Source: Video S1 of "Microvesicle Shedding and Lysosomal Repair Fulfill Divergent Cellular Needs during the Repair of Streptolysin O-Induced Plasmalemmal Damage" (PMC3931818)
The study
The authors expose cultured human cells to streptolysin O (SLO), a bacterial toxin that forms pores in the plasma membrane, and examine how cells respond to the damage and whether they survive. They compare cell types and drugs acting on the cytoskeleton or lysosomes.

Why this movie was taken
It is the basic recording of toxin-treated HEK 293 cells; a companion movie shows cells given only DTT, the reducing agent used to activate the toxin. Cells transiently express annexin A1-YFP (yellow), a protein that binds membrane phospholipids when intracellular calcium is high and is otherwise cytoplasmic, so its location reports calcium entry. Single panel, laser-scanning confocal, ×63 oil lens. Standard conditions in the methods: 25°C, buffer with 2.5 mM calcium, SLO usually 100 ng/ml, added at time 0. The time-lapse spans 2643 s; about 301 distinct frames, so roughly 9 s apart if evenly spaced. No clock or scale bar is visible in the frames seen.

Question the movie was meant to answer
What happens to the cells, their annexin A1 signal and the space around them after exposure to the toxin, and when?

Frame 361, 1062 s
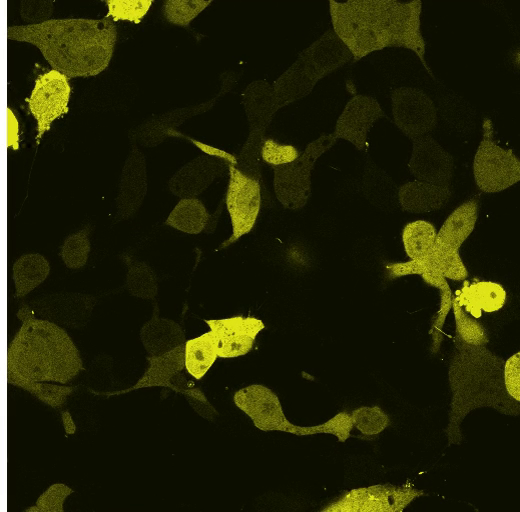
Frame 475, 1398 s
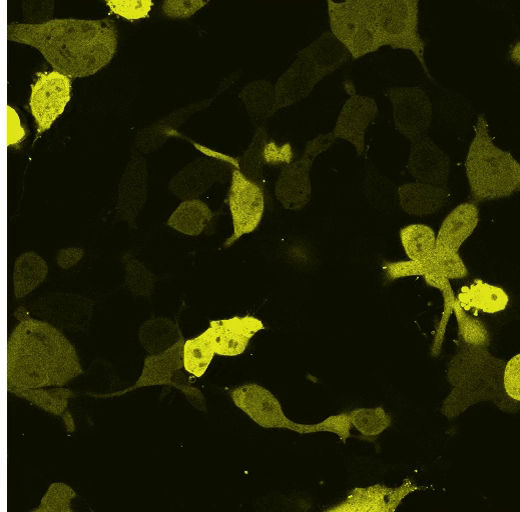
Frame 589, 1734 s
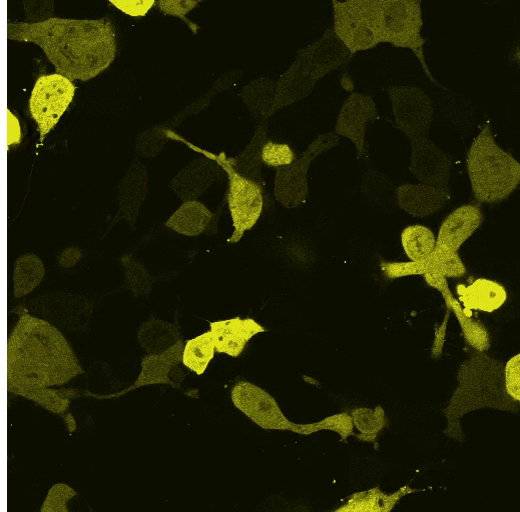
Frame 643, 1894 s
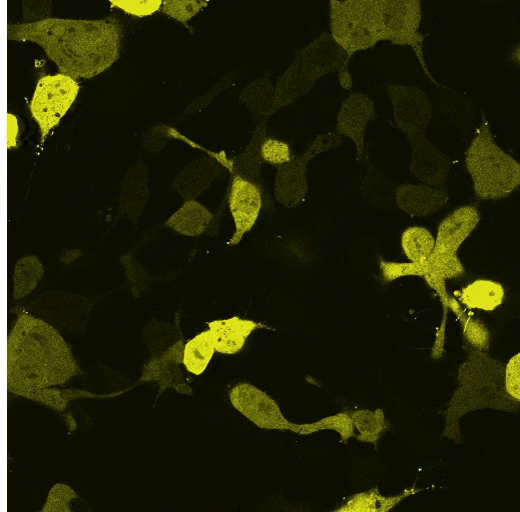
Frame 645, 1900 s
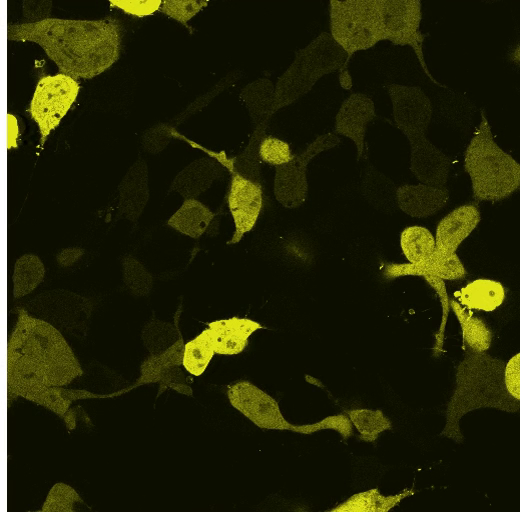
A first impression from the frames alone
One process gathers annexin A1 while its cell body is drained and neighbours are unaffected. From about 1422 s the process brightens and becomes studded with blebs; one is a hollow ring at about 1451 s. The body stays diffuse and loses about a fifth of its signal by 1504 s (measured in the earlier notes), while neighbours do not fade. At 1510 s a large bright bleb sits on a process that looks cut off from the body. Annexin A1 needs high calcium to bind membrane, so this suggests a calcium rise confined to one process, which traps annexin from the rest of the cell. The process may act as a sacrificial compartment. This is more specific than general blebbing, because the loss and the gain can be compared within one unsaturated cell.

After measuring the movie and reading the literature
Damaged cell branch gains repair protein, body temporarily dims
In one toxin-treated cell, and in one further cell in another movie, annexin A1 built up in a branch or bleb while the cytoplasm of the cell body dimmed much more than its nucleus, and the cytoplasm then recovered; whether the branch draws the protein out of the body was not tested.

Streptolysin O makes holes that admit calcium, and annexin A1 then sticks to nearby membrane. The first reader saw one process collect annexin while its body dimmed. The pixels confirm this in that one cell; they do not show the cause, and they contradict the idea that the process was sacrificed.

From 1416 s the process base brightens and blebs; a ring appears at 1451 s and a filled bleb from 1457 s. No process pixel is saturated. Body cytosol falls 138 -> 110 and recovers to 138. The nucleus, in the same slice, falls 121 -> 115. Cytosol is brighter than nucleus throughout the movie except here. Body and process totals peak oppositely in the same frame. After 1510 s the bleb retracts and the gap closes.

Several measurements weaken a simple transfer. The in-plane sum is not conserved, the body outline shrinks by about a fifth, and far cytosol falls more than near cytosol. One of four neighbour boxes drifted. No calcium dye, z-stack or volume marker exists, so cause and mechanism are untested.

Repeat: in Video S6, 1 of 3 bleb-loading episodes gives a deep reversible dip (near cytosol/nucleus 1.06 -> 0.60 -> 1.16), one gives a brief dip and one none. Across all frames the bleb and cytosol are uncorrelated. S9 is partial; S8 and S10 are not informative. Control: in DTT-only S2, 0 of 18 cell-sites show a 15% within-cell dip, against 6 of 22 in the main movie. Most of those six are moving edges or blebbing cells, and this event ranks sixth.

The most likely account (about 55%) is a temporary sink: annexin binds in the damaged compartment, soluble annexin follows, and release lets it return. A shape or plane change of the body and hydraulic filling of an organelle-free bleb remain serious rivals and probably contribute.

All eight figures were opened. The source already shows local, reversible recruitment in HEK 293 protrusions and blebs (Fig. 4B, Fig. 5) and says body annexin stays in the cytoplasm. In the passages read it does not mention dimming and recovery of the body. A review mentions annexin A1 in blebs that seem to compartmentalise cytoplasm, citing a 2011 paper that I could not open. What is left as new is narrow: a reversible, nucleus-sparing dimming of body cytosol, seen in two HEK 293 cells. Z-stacks with a calcium dye and a free red protein as volume marker would decide it.

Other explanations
1. Change of plane, height or shape of the cell body, as main cause (about 22%). For: outline shrinks by about a fifth, the posterior end retracts and dims most, near cytosol overshoots, the sum is not conserved. Against: nucleus in the same slice changes 5%; the cytosol/nucleus order inverts once in the movie; 0 of 18 control sites reach 15%. A nuclear control does not exclude a slice change affecting only the thin posterior end.

2. Hydraulic transfer of cytosol into the bleb, with an organelle-free bleb looking brighter (about 18% as main cause; likely contributes). For: the bleb is filled, not rimmed, for nearly the whole event; body shrinks as it inflates. Against: moving cytosol does not by itself lower the concentration left behind; a ring came first.

3. Permanent sacrifice or amputation (about 2%). Against: the bleb retracts, the gap closes, cytosol recovers and the process persists.

4. Leak of annexin from the body through pores (about 2%). Against: recovery within about 4 minutes.

5. Saturation, bleaching or duplicate frames (about 1%): against, checks.

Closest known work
Nearest opened: PMC3931818 (source). Same: probe, toxin, cells, local reversible annexin recruitment in a protrusion (Fig. 4B) and bleb (Fig. 5). Left as new: the accompanying reversible dimming of body cytosol with the nucleus largely spared, in 1 cell here and 1 of 3 loading episodes in S6. PMC6420883 (review, passages opened): reversible annexin translocation, and A1 in large blebs that 'appear to compartmentalize cytoplasmic content'; it cites Babiychuk 2011, 'Blebbing confers resistance against cell lysis', which was searched for, not found, and NOT read. That paper could already contain the effect. PMC11398502 (search excerpt only): annexins recruited into a scab, then shed. PMC4262254 (search excerpt only): spine-neck barrier, a loose parallel.

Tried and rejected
- Fixed posterior box gave -30%, but the outline retracted over it; replaced by an eroded mask, -20% overall.
- Conservation of body plus process: failed (slope -1.46).
- Near-before-far emptying in the main cell: not supported by depth (far falls more); only refilling is near-first, and the near value overshoots.
- S6 frame-wise coupling of bleb and cytosol: no correlation (r = -0.06; changes -0.01), partly because the bleb fills while the cytosol is already recovering. Near cytosol begins to recover at 113 s although the bleb total peaks at 120 s.
- First interior-dip scan: too sensitive to moving edges. A within-cell version gives 0 of 18 S2 sites and 6 of 22 main sites at 15%; this event ranks only 6th, the larger ones viewed being edges, blebs or border cells. So the scan does not single this event out within the main movie.
- Transient-brightness map: dominated by movement in both movies.

